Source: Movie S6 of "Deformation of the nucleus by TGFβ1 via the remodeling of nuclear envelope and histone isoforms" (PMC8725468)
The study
The authors treat cultured human Huh7 hepatocellular carcinoma cells with the growth factor TGFβ1 and ask what it does to the shape of the nucleus and to the nuclear envelope, and what part lamins, other envelope proteins and histones play.

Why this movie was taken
It tests the role of lamin A, using Huh7 cells in which LMNA was knocked out by CRISPR/Cas9 (LMNA_KO), treated with TGFβ1. Recording started after 24 h of TGFβ1. Green is GFP-NLS, a GFP carrying a nuclear localisation signal, used to track nuclear-residing proteins; red is mCherry-H2B, a histone marking chromatin. Overlap looks yellow to orange. Single panel, live confocal imaging; the matching figure images are sums of z-stacks. 59 frames, about 10 min apart by the printed clock, which runs from 0 to 9 h 40 min of recording. Scale bar 10 µm.

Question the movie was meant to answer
In TGFβ1-treated cells lacking lamin A, where is the GFP-NLS relative to the chromatin over time, does its distribution change, and how does the shape of the nucleus behave?

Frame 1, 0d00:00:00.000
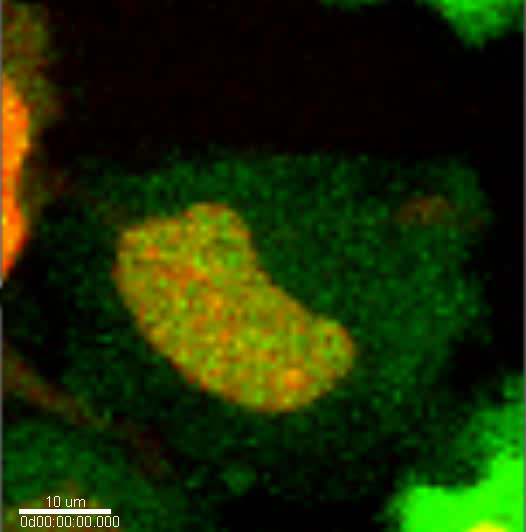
The cell at the centre is a Huh7 hepatocarcinoma cell without lamin A, 24 h into TGFβ1 treatment. Its nucleus depends on a double membrane, pore complexes and an underlying lamina. In other cells, A-type lamins stiffen this shell against cytoskeletal forces, and their loss often gives misshapen nuclei prone to blebbing or rupture; B-type lamins presumably remain here. Importins carry GFP-NLS inward through the pores, while a protein this small may also leak back, so its level in the nucleus reflects both active import and envelope integrity. If the envelope tore, GFP-NLS would spill into the cytoplasm within minutes and return after repair, while mCherry-H2B, bound to DNA, would stay put.

For now the barrier is holding: GFP-NLS is concentrated throughout the H2B-marked chromatin, with only a weak pool in the cytoplasm, perhaps from leak, new synthesis or an earlier rupture. The nucleus is already bent, about 30 µm long, with a shallow concavity facing the broad cytoplasm and a rounded lobe at one end, but chromatin and GFP-NLS share the same outline. A faint H2B-positive body near the far cell edge could be a micronucleus. A neighbour has intense GFP outside any visible chromatin, from either high expression or leakage.

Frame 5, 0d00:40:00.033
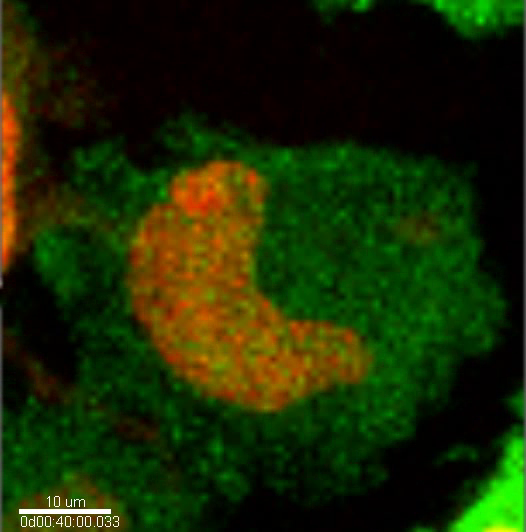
The nuclear envelope has probably ruptured. Over the first 30 min GFP-NLS stays inside while the nucleus bends from a bean into a crescent and its projected area grows by about a tenth. At 20-30 min a lobe bulges from the upper end behind a notch, with H2B 10-20% thinner than in the nuclear body but GFP-NLS as strong. In other cells such chromatin-poor blebs commonly rupture (PMC12669966). Then, between 30 and 40 min, GFP-NLS falls from about 2.5 times the adjacent cytoplasm to about 1.4 times. The cytoplasmic pool rises by at least as much, so the protein has moved rather than bleached. mCherry-H2B keeps a sharp outline, and no chromosomes condense, so this is not mitotic envelope breakdown.

In the same 10 min step the thin-chromatin lobe flips to H2B about a fifth denser than the body. Focal chromatin condensation at the rupture site is known in Lmna-null fibroblasts (PMC4962089), so this lobe is the likely tear, though no jet of GFP is caught at 10 min sampling and a sudden import failure could also let so small a protein out. Actomyosin or microtubule forces are probably bending a shell weakened by lamin A loss; TGFβ1 may add to that load, but this movie alone cannot separate the two.

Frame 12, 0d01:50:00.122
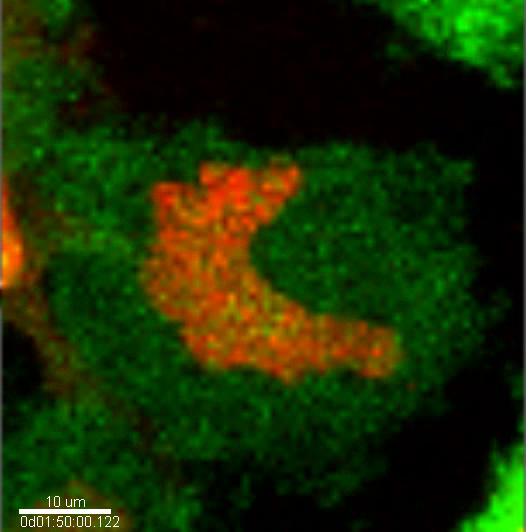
The nucleus has not recovered its barrier 70 minutes after the presumed rupture. GFP-NLS does not refill the H2B-marked area; its excess over the adjacent cytoplasm shrinks further, from about 1.4-fold to 1.2-fold, as the last gradient levels out. In other cells, ESCRT-III and BAF commonly reseal such tears within tens of minutes; even LMNA-knockout HT-1080 cells refill with a half-time of about 23 min (PMC4962089). Here the hole may be staying open or reopening, or import may have failed.

Meanwhile the nucleus folds and narrows. For the first 20 min it remains a fairly smooth crescent; by 80 min its rounded back has flattened and its upper end is cut into lobes by a deepening notch. Its projected area shrinks by about 10%, perhaps because escaping protein lowers the internal osmotic pressure, although tilting could contribute. H2B climbs further in the upper lobe, to about 1.3 times the body by 60-70 min, suggesting locally compacted chromatin beside the presumed tear.

The possible micronucleus travels about 17 µm between 50 and 80 min, straight to the inner edge of the nucleus, where it cannot be told apart by 90 min. This fits transport along microtubules toward a centre in the bay, unlabelled here, and then merging with or passing over the nucleus.

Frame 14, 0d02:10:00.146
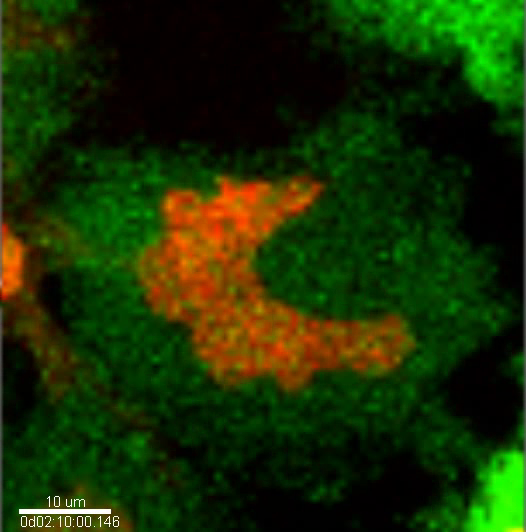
The nucleus still has no working barrier 90 min after the presumed rupture, yet it keeps changing shape. GFP-NLS does not build up again over the chromatin, so either the envelope has not resealed or import has not resumed. H2B keeps its sharp border, showing that the chromatin holds together as a body even though soluble protein is not retained.

The two arms of the crescent lengthen by roughly 1.5 to 2.5 µm into the broad cytoplasm, while the back of the nucleus barely moves. The upper arm extends over both 10 min steps, and by the end it tapers to a point. This fits local pulling on the tips, perhaps through LINC-complex links to actin or microtubules, or chromatin being squeezed along the arms around an unlabelled obstacle. The cell margin is also remodelling, with a protrusion forming beyond the upper arm, so changing cytoskeletal tension is plausible but not shown.

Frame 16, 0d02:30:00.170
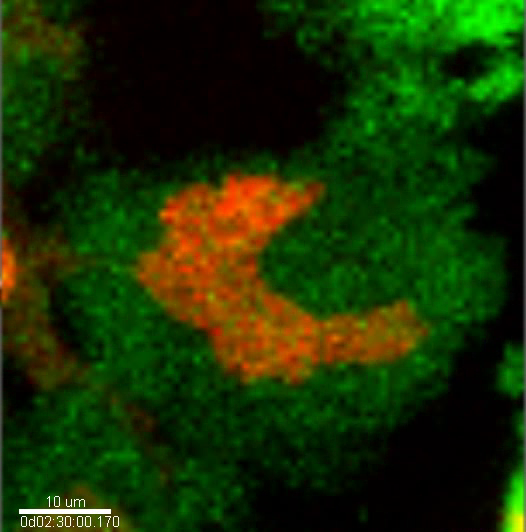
The cell is now reshaping itself asymmetrically around a nucleus that still has no working barrier. Its margin spreads beyond the upper arm until its cytoplasm appears to meet or overlap a strongly GFP-positive neighbour on that side, mostly in the first 10 min. The opposite, lower margin withdraws, and the GFP-rich cell beyond that margin, bright since the start, is retreating from view. This looks like protrusion coupled to retraction, probably driven by actin assembly and actomyosin contraction. TGFβ1 is known to promote such motility in epithelial cells, but its contribution cannot be isolated here.

The nucleus changes with it, though more modestly. The lower arm lengthens by about 1.5 µm and curls inward, while the lower back of the nucleus moves in by roughly 2 µm, leaving a straighter back with a pointed apex. The upper arm stops extending and thickens at its base. Arms no longer lengthening together suggests locally uneven forces, or chromatin shifting along the crescent, rather than uniform shrinkage. GFP-NLS stays spread through the cytoplasm, so nearly two hours after the loss nuclear retention has not returned.

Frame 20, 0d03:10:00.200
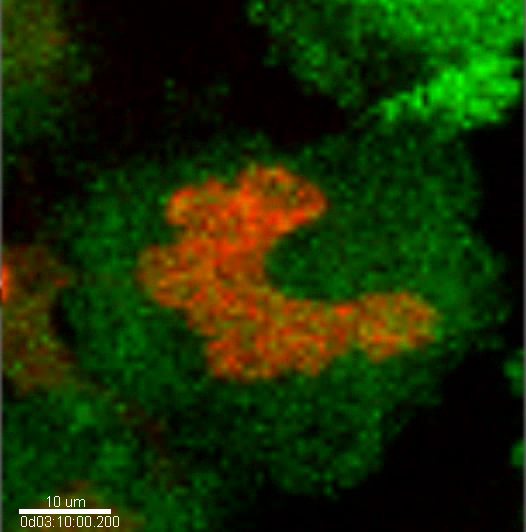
The nucleus is being divided into rounded lobes while its barrier stays lost. From about 20 min into this interval, the pointed upper arm blunts into a bulb, its notches deepen and separate it from the back, and the lower arm swells at its end and advances about 1.5 µm beyond a shallow neck. The back barely moves, so the change is local rather than a shift of the whole nucleus. H2B is thinner inside the upper bulb than at its rim, and relatively weak in the lower one. The lobes may therefore be bulging where the lamina is weakest, with chromatin spread thinly inside; shifting cytoskeletal constraints could do the same. GFP-NLS does not build up in either lobe, so rounding has not brought retention back.

The cell's lower edge, withdrawing earlier, pushes out again and then partly retreats, while the far edge retracts and re-spreads. The bright neighbour extends a tongue along the contact. Such fluctuating protrusion suggests an active actin cortex and a living cell, despite the leaky nucleus.

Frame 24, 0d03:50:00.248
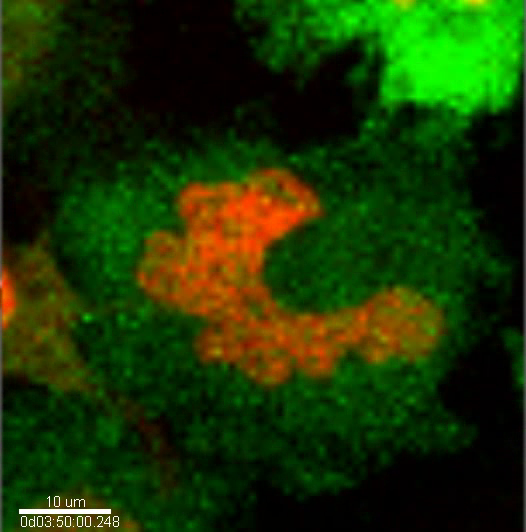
The leaky nucleus keeps subdividing into lobes, now along its lower back as well as at its ends. From about 20 min into the interval, clefts cut that once continuous edge into a row of small bulges. The cleft below the mid-back lobe deepens, and the lower arm's end rounds up beyond a slightly narrower neck. H2B thins in this terminal lobe but stays dense at the base of the upper arm, so chromatin is probably unevenly packed, although differences in thickness would look similar. Repeated small bulges suggest many weak patches in the lamina, or cytoskeletal bundles indenting it between them. GFP-NLS over the terminal lobe stands only about a quarter above the cytoplasm beside it, which greater thickness or weak residual retention could explain. That is far below the 2.5-fold or greater excess before the loss, so over three hours later retention has not returned.

The cell still protrudes: its lower margin spreads several micrometres outward, mainly between 20 and 30 min. The bright neighbour withdraws its tongue, then advances a broad, GFP-rich front, showing that its contact with this cell is dynamic too.

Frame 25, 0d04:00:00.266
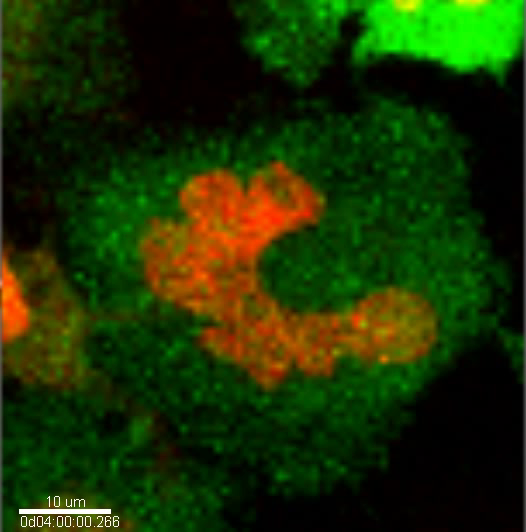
The cell and its bright neighbour pull apart within this 10 min step. The neighbour's front withdraws by about 5 µm, opening a dark gap, while this cell's facing margin becomes a smooth, rounded edge. No GFP bridge spans the gap, so any adhesion there was probably weak, or the two had merely overlapped. The lower margin facing the open space also retracts by several micrometres and straightens, reversing its recent spreading. Actomyosin contraction is a likely cause.

The nucleus segments further. The cleft between the two upper lobes deepens, and the lower arm's end rounds into a near-sphere 8–9 µm across, absorbing the small bulge beside its neck. Such rounding suggests a soft, still membrane-bounded lobe, perhaps inflated by pressure as the cell contracts. GFP-NLS is now strongest over this lobe, about a quarter above the cytoplasm around it, while the H2B-dense upper arm carries less. A thicker sphere, or fluid filling a lobe with little chromatin, could account for so small an excess, and restored retention should raise it far more.

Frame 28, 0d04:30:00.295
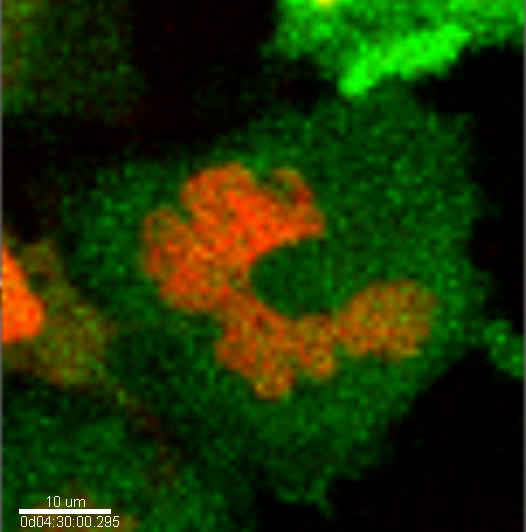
The leaky nucleus is thinning into lobes joined by narrower bridges. The terminal lobe of the lower arm first stretches from a sphere into an oval, then, in the last 10 min, pinches off more sharply at its neck, while a second waist narrows between the back and the lower arm. Chromatin still spans both, so no fragment has separated. Cytoskeletal bundles tightening around a soft envelope could do this, though neither is labelled.

In the upper bulb, H2B retreats to a thin rim around a hollow where GFP is about as strong as in the cytoplasm. This could be a chromatin-poor hernia or a cytoplasm-filled fold; the lack of extra GFP fits lost retention in either case.

The separation from the neighbour was brief: this cell puts out small protrusions, a thin strand spans most of the gap, the neighbour's tongue follows, and by 4 h 30 min its broad GFP-rich front touches or overlaps the cell again. Cortical motility therefore continues almost four hours after the loss.

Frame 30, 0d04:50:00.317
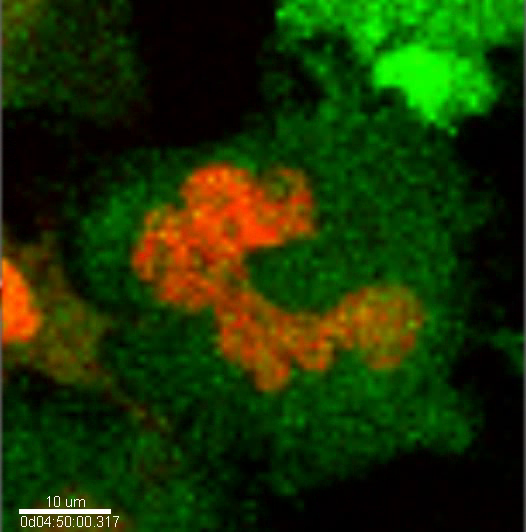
The narrow neck on the lower arm does not go on to separate. By 4 h 40 min chromatin bridges it more broadly, and by 4 h 50 min the end lobe has relaxed from an oval to a near-sphere, joined to the arm by a short, continuous chromatin bridge. The constriction is therefore at least partly reversible, which fits fluctuating cytoskeletal load on a soft envelope better than steady progress toward fragmentation, though lobe rotation could contribute.

Elsewhere chromatin keeps rearranging. The H2B ring in the upper bulb is clearest at 4 h 40 min, then its hollow partly fills in, while the outer back lobe bulges by about 1 µm and its H2B becomes patchier. GFP-NLS still does not build up over the chromatin, so retention remains lost.

The cell's lower margin spreads several micrometres into open space, mainly in the last 10 min. The neighbour's front breaks up and reforms as a compact, GFP-rich lobe farther along the contact, suggesting continuing actin-driven remodelling in both cells.

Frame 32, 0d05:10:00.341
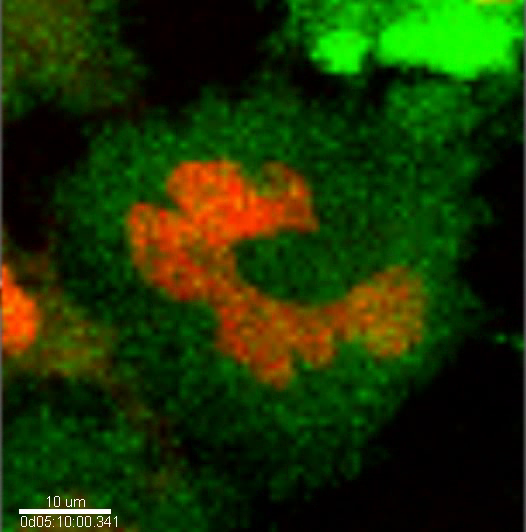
The nucleus folds further along its back while the cell shifts its footprint, and its barrier remains lost. The cleft between the outer back lobe and the upper lobe cuts inward, mostly in the last 10 min. The upper lobe moves about 1.5 µm toward the nuclear back, where the cell margin also spreads by 2–3 µm. The inner face of the crescent shifts the same way, widening the bay, so cytoskeletal links may be carrying this part of the nucleus with the advancing cytoplasm, though pushing from within the bay would look similar.

The end lobe changes from a sphere to a wedge with a broader neck, and the upper arm's inner corner sharpens again, suggesting locally changing loads on a soft envelope. GFP-NLS still does not build up over the chromatin.

At the lower margin, a thin protrusion appears by 5 h 00 min; this corner then retracts about 7 µm into a straight edge, probably by actomyosin contraction. The neighbour's GFP-rich front withdraws about 5 µm in the same step, so contact remains transient.

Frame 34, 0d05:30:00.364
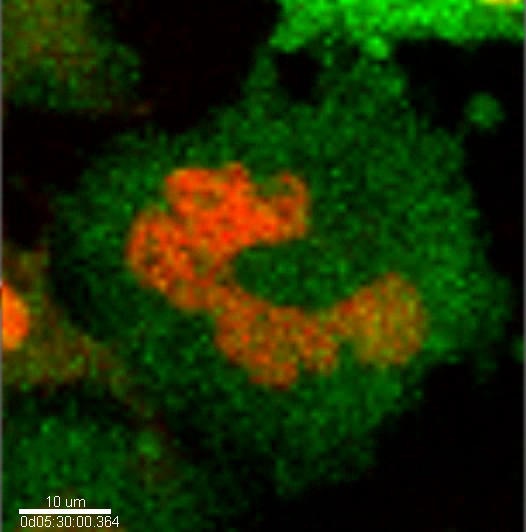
The cell redistributes its margin while its leaky nucleus relaxes locally. The corner below the bright neighbour first extends a pointed tip, then withdraws by 5 h 30 min, leaving a round GFP-containing body about 4 µm across, joined by at most a faint strand. This is probably a retraction remnant, with cytoplasm pooled at a still attached tip. It contains no visible H2B, so it is not evidently a micronucleus. The side near the nuclear end lobe meanwhile spreads about 4 µm, mostly in the last 10 min, while narrow processes keep contact with or overlap the neighbour as its front recedes.

The end lobe rounds from its wedge back toward a sphere, the upper arm's sharp corner blunts by 5 h 20 min, and the cleft beside the outer back lobe partly closes. This reversal supports fluctuating load on a soft envelope, although rotation could contribute. GFP-NLS over the thin-chromatin end lobe remains roughly a quarter above the cytoplasm beside it and does not climb, so shape relaxation has not restored retention nearly five hours after its loss.

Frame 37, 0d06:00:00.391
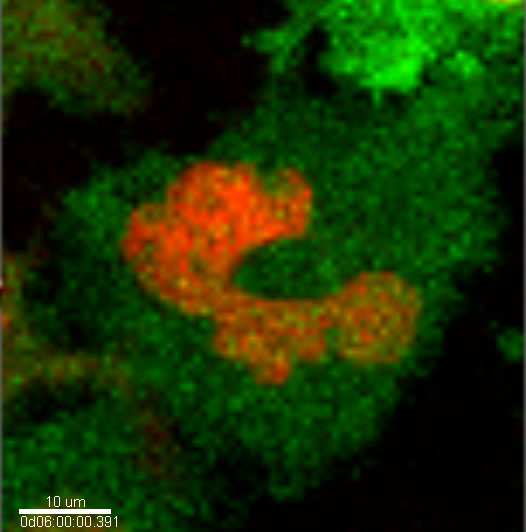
The cell swings its spreading toward the bright neighbour, while its leaky nucleus smooths out part of its folding. The corner that had withdrawn re-spreads by about 5-8 µm, mainly from 5 h 40 min. By 5 h 50 min cytoplasm reaches the site of the round GFP body, which is no longer separate. This fits a retraction remnant being reabsorbed or covered. Meanwhile the side near the nuclear end lobe puts out a brief protrusion, then retracts about 5 µm into a straight edge, probably by actomyosin contraction. The neighbour extends, withdraws and re-extends its front.

In the nucleus, the cleft between the outer back lobe and the upper lobe largely closes by 6 h, so chromatin looks continuous there. The end lobe is nearly spherical, and one lower bulge narrows to a small nub. Clefts therefore stay reversible, though overlap of lobes in projection could also hide one. GFP-NLS still does not build up over the chromatin, more than five hours after its loss, so spreading and partial unfolding have not restored retention.

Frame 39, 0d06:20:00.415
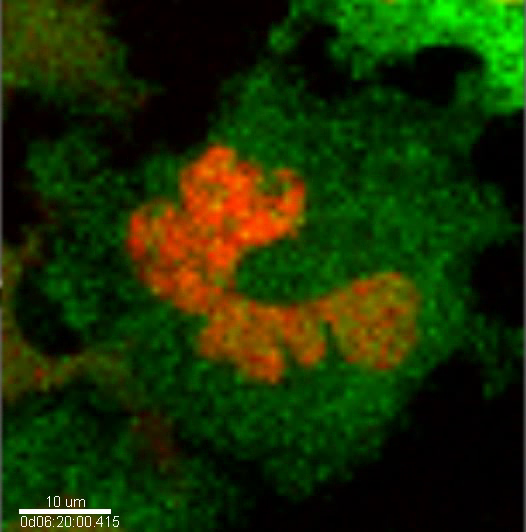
The nucleus folds again, so the smoothing seen at 6 h was temporary and its barrier is still lost. The cleft between the outer back lobe and the upper lobe reopens by 6 h 10 min and then deepens, as the upper lobe pushes out about 2 µm. Cytoplasm beyond it spreads by several micrometres the same way, so cytoskeletal coupling may be drawing the lobe along. Clefts between the lower-arm bulges also sharpen, and the end lobe goes from a sphere to a wedge, yet chromatin stays continuous along the arm. The hollow in the upper bulb is again clearly ringed by H2B. Recurrent folding at similar sites suggests persistent weak or tethered patches in the envelope, though changing overlap of lobes could contribute.

The margin beside the end lobe spreads about 3 µm, mostly in the first 10 min. By 6 h 20 min the neighbour's front has largely withdrawn, opening dark gaps with contact left only in places. GFP-NLS shows no nuclear build-up.

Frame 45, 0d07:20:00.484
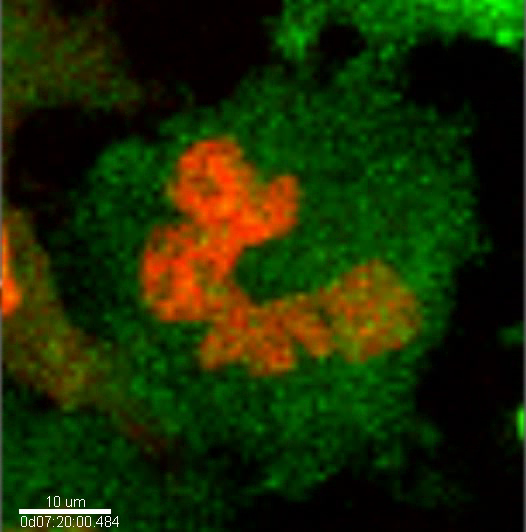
The leaky nucleus constricts again between its upper and back lobes, still without a working barrier almost seven hours after the presumed rupture. The cleft stays fairly shallow until 7 h, then cuts inward over the last 20 min, and the back lobe ends about 1.5 µm closer to the bay. Chromatin remains continuous across this waist, so the lobes have not separated. H2B also rearranges: the hollow in the upper bulb fills in, while a new H2B-poor spot appears in the neighbouring upper lobe by 7 h 10 min. Shifting hollows suit moving envelope folds or redistributing chromatin better than one fixed hernia, though rotation could contribute. GFP-NLS does not build up in any lobe.

The cell becomes more compact. Its margin behind the nuclear back draws in and rounds up, and the far side withdraws from the bright neighbour, whose contact dwindles to a thin strand that is gone there by 7 h 20 min. Actomyosin contraction, probably responsible, could also load the soft nucleus. Another cell's H2B-positive nucleus moves into view behind the withdrawn margin.

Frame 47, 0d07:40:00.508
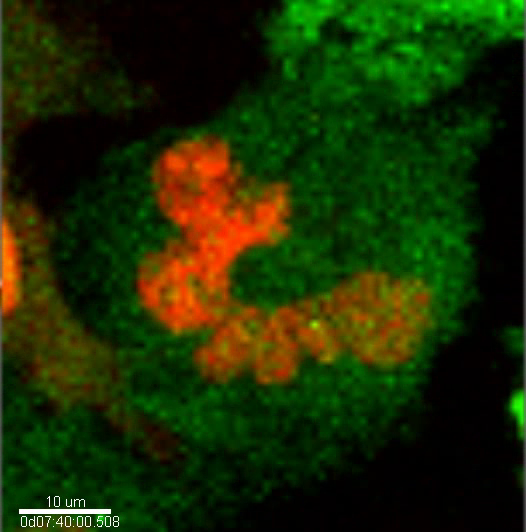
The leaky nucleus becomes more clearly lobed without breaking apart. The upper lobe swings about 1.5 µm outward, away from the bulb beside it, and the notch between them opens. Meanwhile the back lobe rounds up and shifts slightly toward the lower arm, widening the cleft beneath the upper lobe. Chromatin stays dense and continuous where these lobes meet, so this looks more like hinging around a shared core than fission. Along the lower arm, two small bulges round up and the cleft between them sharpens, while the gap beside the end lobe largely closes, so folding remains locally reversible. Uneven cytoskeletal load on a soft envelope is still the likeliest cause, though rotation could contribute. No lobe gains GFP-NLS: the end lobe keeps its small excess over the cytoplasm beside it and the upper lobes have less, seven hours after the loss.

The cell margin beside the end lobe retracts almost to the chromatin by 7 h 30 min, yet the lobe keeps its form; the margin then re-spreads 2–4 µm, while the frayed lower margin becomes straight. The neighbour's GFP-rich front advances several micrometres and closes the gap, re-establishing contact or overlap.

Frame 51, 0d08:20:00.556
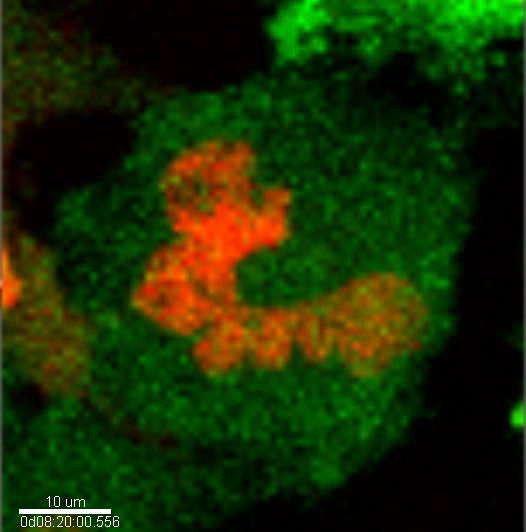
The leaky nucleus keeps shifting its lobes without dividing or regaining its barrier. The upper lobe swings back about 1.5–2 µm toward its neighbouring bulb, largely reversing its earlier outward swing, and an H2B-poor hollow appears there by 7 h 50 min and persists, with GFP no stronger than in the cytoplasm. A lasting cytoplasm-filled fold or chromatin-poor pocket could explain this. The back lobe becomes pointed in the last 10 min, while clefts between the lower-arm bulges sharpen, yet a continuous chromatin strip lines the bay. Cytoskeletal indentation from the outer side would fit, but rotation could contribute.

The cell retracts almost to the end lobe again by 8 h, then re-spreads there, along its lower margin and beyond the upper lobe, becoming rounder. The neighbour's front pushes a tongue over or against it, then withdraws from 8 h, leaving a widening gap. Protrusion remains active in both cells more than seven hours after GFP-NLS retention was lost, so the persistent leak has not stopped cortical motility.

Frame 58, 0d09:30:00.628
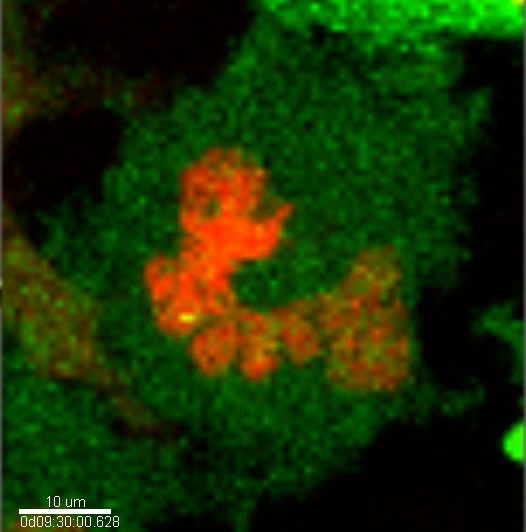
The leaky nucleus now deforms in step with the nearby cell edge, which suggests that cell contraction is loading its soft shell. When the margin beside the end lobe draws in by 8 h 40 min, the lobe becomes a wedge about 13 µm long; when the margin re-spreads by 9 h, it shortens and rounds up. As the edge retracts again to within 1.5 µm of the chromatin by 9 h 20-30 min, the lobe lengthens along it by about 3 µm. Actomyosin is probably squeezing or pulling it, though rotation could contribute, and an equally tight margin at 7 h 30 min left the lobe little changed, so edge position is not the only load. The lobe's projected area grows by about a quarter while GFP-NLS over it dims by about a fifth, as expected if it is flattening.

The margin behind the upper lobe also withdraws, while the cell spreads toward the bright neighbour and meets or overlaps it by 9 h 30 min. The upper lobe moves about 2 µm the same way, the upper arm ends in a fine spur, and clefts along the back and lower arm sharpen, but chromatin stays continuous.

Nearly nine hours after its loss, GFP-NLS retention has not returned. A tiny GFP-bright spot over the back lobe, resembling a cytoplasmic streak 10 min earlier, is probably a passing particle rather than renewed import.

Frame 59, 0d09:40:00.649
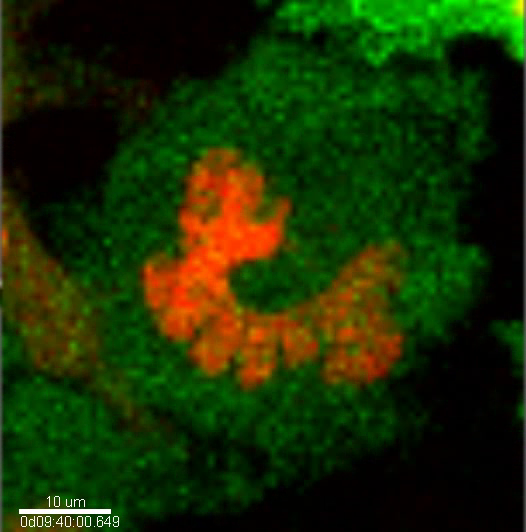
The cell pushes its margin out again beside the nuclear end lobe, and the soft lobe deforms with it, though not by simply rounding up as before. Cytoplasm spreads about 6-7 µm past the lobe in 10 min, while the thin protrusion below it withdraws. The lobe's straight outer flank becomes indented next to the new cytoplasm, leaving a tapered upper tip and a rounded lower part. Local indentation by cytoskeleton or inflowing cytoplasm would fit, so squeezing by the retracting edge is probably only part of the load; rotation could contribute.

The notch beneath the upper arm's spur opens, and the lower-arm clefts persist, yet chromatin stays continuous. The GFP-bright spot over the back lobe is gone, supporting a passing particle.

The recording ends with GFP-NLS still cytoplasmic, nine hours after its loss. In this one lamin A-deficient cell, the barrier defect outlasts many reversible changes of nuclear shape; separating lamin A loss from TGFβ1 needs control cells.

